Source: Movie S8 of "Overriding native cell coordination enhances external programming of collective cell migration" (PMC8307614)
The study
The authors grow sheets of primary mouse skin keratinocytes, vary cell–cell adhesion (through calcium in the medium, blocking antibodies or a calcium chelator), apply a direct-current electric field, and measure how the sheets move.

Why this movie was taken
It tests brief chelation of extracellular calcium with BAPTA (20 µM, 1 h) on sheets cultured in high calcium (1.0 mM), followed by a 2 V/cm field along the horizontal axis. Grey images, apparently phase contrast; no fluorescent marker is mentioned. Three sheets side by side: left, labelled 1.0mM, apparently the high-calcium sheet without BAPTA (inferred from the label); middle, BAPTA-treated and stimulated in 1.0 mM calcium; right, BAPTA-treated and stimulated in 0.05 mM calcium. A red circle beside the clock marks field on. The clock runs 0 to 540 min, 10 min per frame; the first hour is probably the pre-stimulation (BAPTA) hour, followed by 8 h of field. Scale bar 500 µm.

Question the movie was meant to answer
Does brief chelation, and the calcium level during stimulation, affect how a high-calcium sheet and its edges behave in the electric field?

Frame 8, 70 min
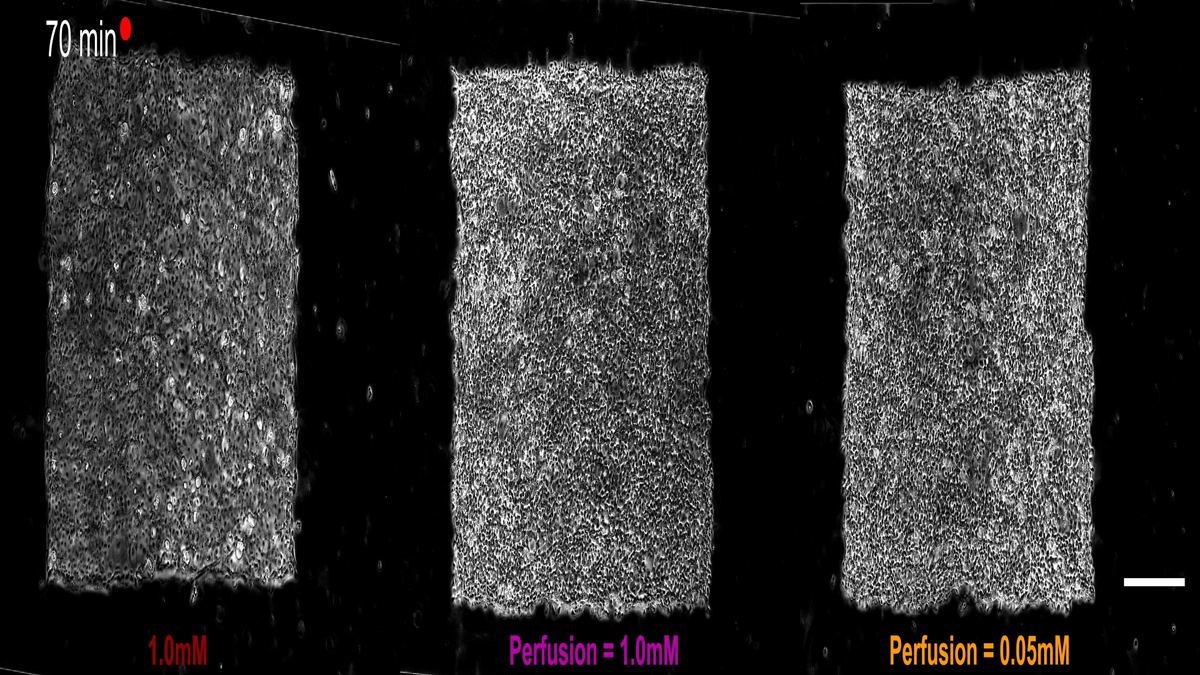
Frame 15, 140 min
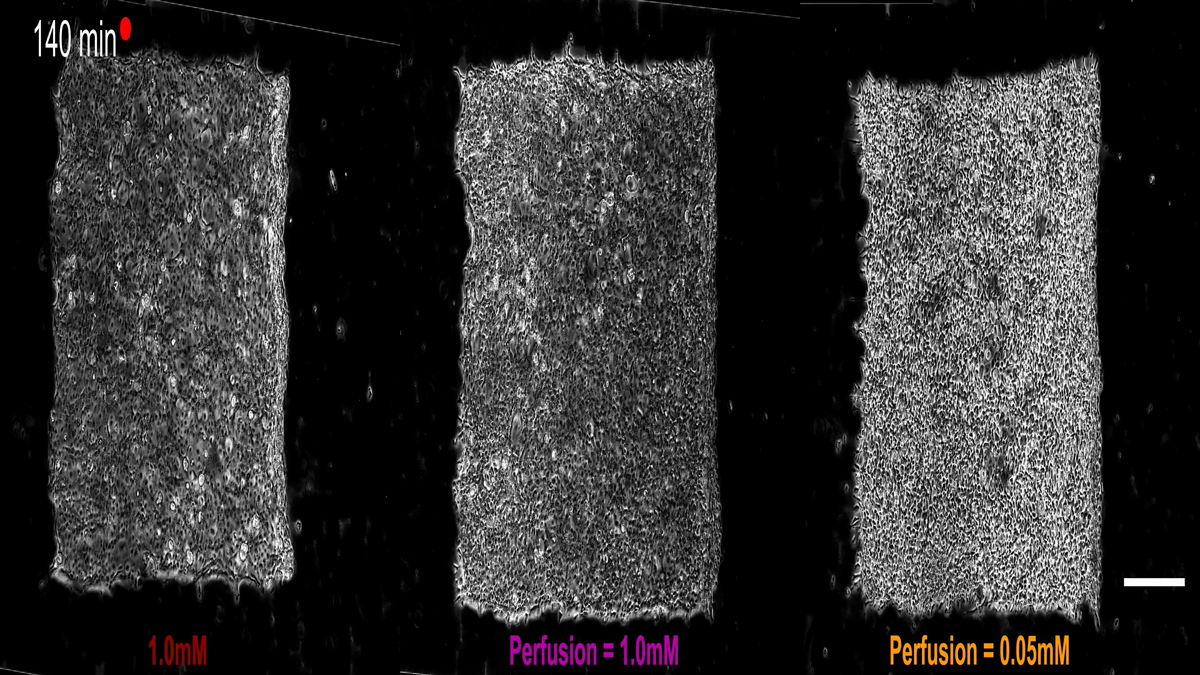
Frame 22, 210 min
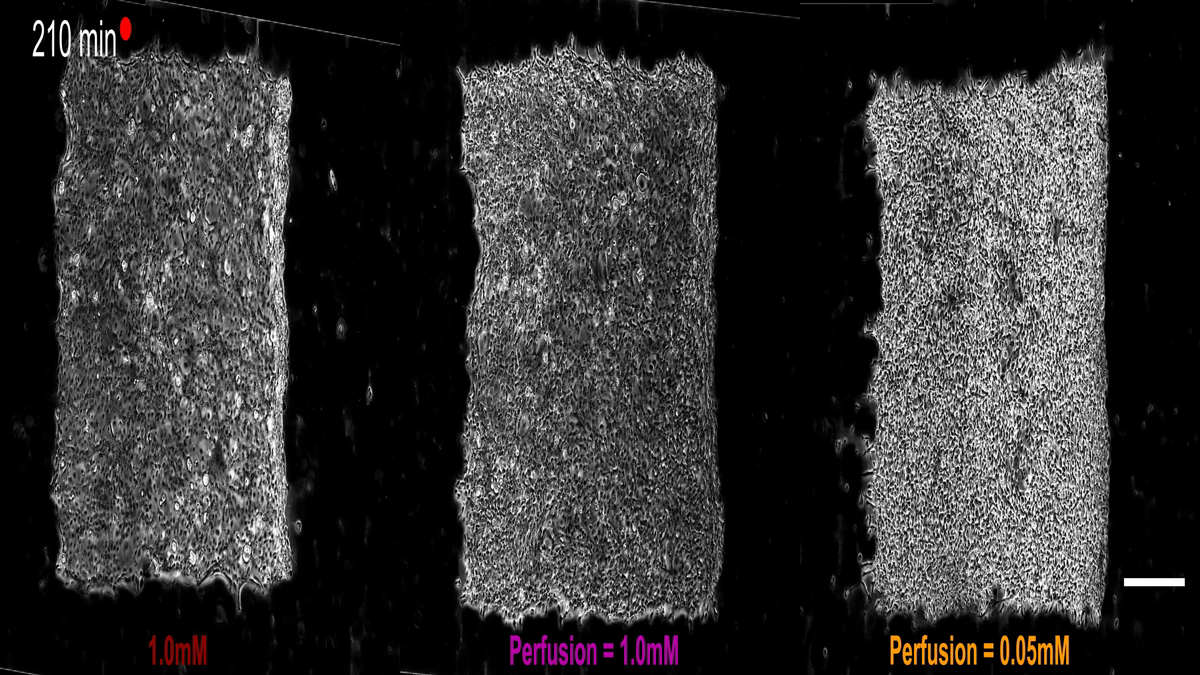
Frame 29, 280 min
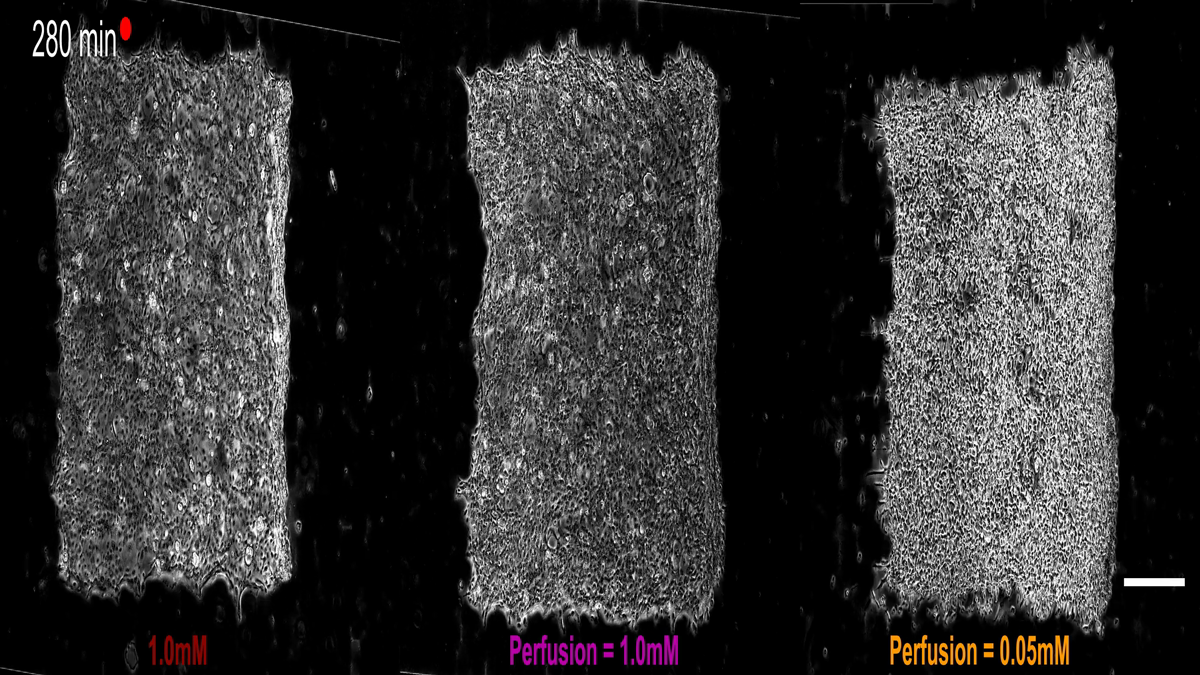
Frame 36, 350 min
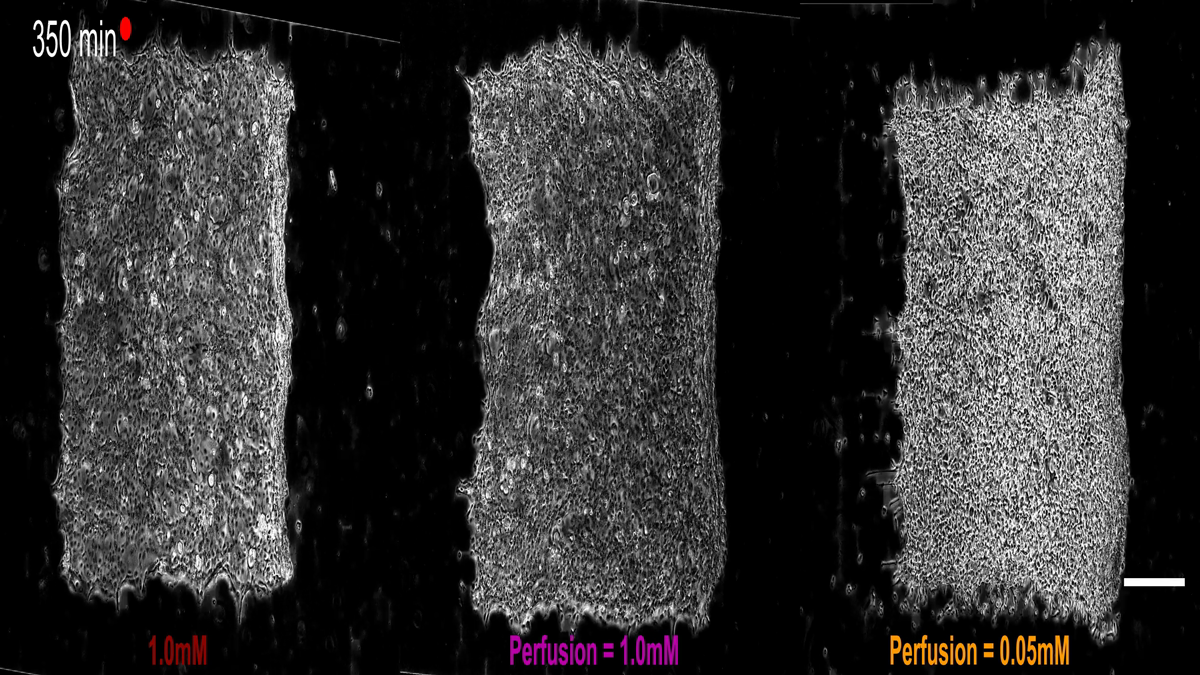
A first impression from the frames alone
Front speeds up as the interior slows, so the sheet compresses and then begins to lengthen. Seen: interior speed falls from about 2.4 to 1.5 µm/min, while the front rises from under 1 to nearly 2 µm/min. The two cross near 420-490 min, and in the last 50 min the front outruns interior and rear. A steady field acting equally on every cell would not give opposite trends. Inference: stored compression may push the margin, margin cells may gain traction slowly, or injured edge cells may be replaced or overrun. The late lengthening could be release of stored compression.

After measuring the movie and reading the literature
Slow front edge of skin sheet later catches up
In two skin-cell sheets with chemically loosened junctions, an electric field moved the bulk at once while the front edge lagged and the tissue behind it was squeezed; hours later the front reached bulk speed, and in the one sheet with a damage dye it did so while carrying a growing band of injured cells.

The cause of this effect is untested: no traction, stress or nuclear density is available, and one of two further movies of the same treatment (S10) does not show the front speed-up. It is seen in 2 of 4 such sheets.

In the main movie the field drives the interior at about 2.3 µm/min in the first hour while the front edge makes 1.1, then 0.9. Markers carried by the measured flow show a squeeze confined to the front fifth, to roughly 0.35-0.6 of its length; the middle keeps its length and the rear stretches. From about 220 min the front speeds up to 1.75, passing the interior near 420-470 min, in 10 of 10 row bands. So the crossing is real, with corrections. Most interior slowing precedes the speed-up. Lengthening is 1-2% of the width, comparable to measurement uncertainty, and the squeeze is retained. Texture confirms only a slight rise in density.

S9 repeats the front speed-up (0.67 to 1.35, 14 of 14 bands) but the interior rises a little too, and the front matches without overtaking. Crossing alone is not special: the 1.0 mM sheets end with front and interior equal because the interior slows.

Squeezing is not enough: three squeezed 1.0 mM sheets do not surge, and a sheet always kept in 0.05 mM has no lag to recover. This is consistent with low adhesion permitting recovery, as junctional E-cadherin stays absent in 0.05 mM. Against it as a requirement, the 0.3 mM sheet also recovers partly, as the paper plots in Fig. 3E.

S9's damage dye allows the clearest test. If the front sped up because injured cells were cleared or left behind, red cells should fall back. They do not: 18 of 18 front spots tracked from 160 min reach 530 min at edge speed (1.04 against 1.04 µm/min), likewise 29 of 29 and 31 of 31 for later starts, some of them the same cells. Rows with red grow from 28% to 91%. After field-off they drift back (12 spots, -0.34 µm/min) as live cells pass them, hinting at stored strain, though calcium was restored then.

The source plots the fading slow strip (Fig. 5C) and front recovery in 0.3 mM (Fig. 3E), so this is a new case of a known kind. Left as new: full recovery of speed here, a retained local squeeze, and transport of damaged cells in one sheet. A field-off step at 300 min in constant low calcium, with nuclear tracking and traction maps, would decide the cause.

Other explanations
1. Stored compression pushes the front. For: speed rises as squeeze builds; bands slow early are faster late in the main movie (rho -0.73, p 0.016, n 10), not significant in S9 (rho -0.41, p 0.14, n 14). After field-off in S9 the front zone drifts back about 20-25 µm and 12 tracked red spots move at -0.34 µm/min: some strain relaxes, but calcium was restored at the same time. Against: 3 squeezed 1.0 mM sheets do not surge; squeeze is kept as speed peaks. Sole cause 15%; contributor 40%.
2. Injured edge cells are cleared, replaced or overrun, freeing the front. Tested in 1 sheet (S9). Against: red spots near the front tracked individually stay with it: 18 of 18 from 160 min all followed to 530 min, red 1.04 against edge 1.04 µm/min in the same rows; 29 of 29 from 200 min (1.07 against 1.11); 31 of 31 from 320 min (1.23 against 1.27). Rows with red rise 0.28 to 0.91 (160 to 520 min) and red load does not predict late speed (rho 0.05). For: depth behind the edge grows slightly in most cohorts (34 to 47, 42 to 51, 44 to 53 µm; 36 to 31 in the earliest), so slow partial overrunning occurs, clear only near and after field-off. About 8% as main cause.
3. Field drift or whole-sheet speed change. Cannot explain the main movie's diverging trends; in S9 a modest whole-sheet rise (interior 1.24 to about 1.4) accounts for part of the front gain. As main cause 7%.
4. Artefact. Speed-up: below 5% (all thresholds; PIV agrees late). Small lengthening: about 50% edge detection plus rear lag.
5. Rows of piled cells merge and fast cells become the margin: not excluded, about 15%; unlabelled cells were not tracked.

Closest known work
Nearest: PMC8307614 (source, opened). Same: slow or retracted damaged edge, later forward recovery while bulk slows, plotted for 0.3 mM (Fig. 3E with 2C); fading slow strip plotted for this sheet (Fig. 5C). Left as new: recovery to full bulk speed in the BAPTA/0.05 mM sheet, squeeze confined to the front fifth and retained, and damaged cells carried at edge speed (1 sheet).
PMC8962779 (opened, passages): MDCK, edge zones differ from bulk, strain waves, recoil of non-leading edges after field-off; no late recovery of a lagging front in the passages read.
PMC10925272 (opened, passages): model with edges less field-sensitive than bulk, as a fixed parameter; no time-dependent recovery in the passages read.
PMC13440421 (opened, passages): cell build-up under a cathode in patterned fields; follows field geometry.
PMC11378474 (abstract opening only): compressive stress, jamming or extrusion.

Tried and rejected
Release of stored compression as source of lengthening. Clearance of injured cells. Red load as predictor of late row speed: none. Texture width as density measure: does not confirm the squeeze at its implied size. S10 as replicate: negative, though a mask/threshold on a processed dye image. S9 field-off as release test: confounded by calcium restoration and one whole-sheet jump frame at 590 min. S2 0.05 mM edge segmentation is noisy (-0.17 to 2.11), so PIV is used there. Spot tracking from 440 min gave too short tracks. First control run printed nothing, repeated in a check. S9 scale assumes a 2 mm sheet. My earlier wording that the BAPTA/1.0 mM front stays at 0.26 or less was wrong for its first 50 min (1.03) and is corrected.

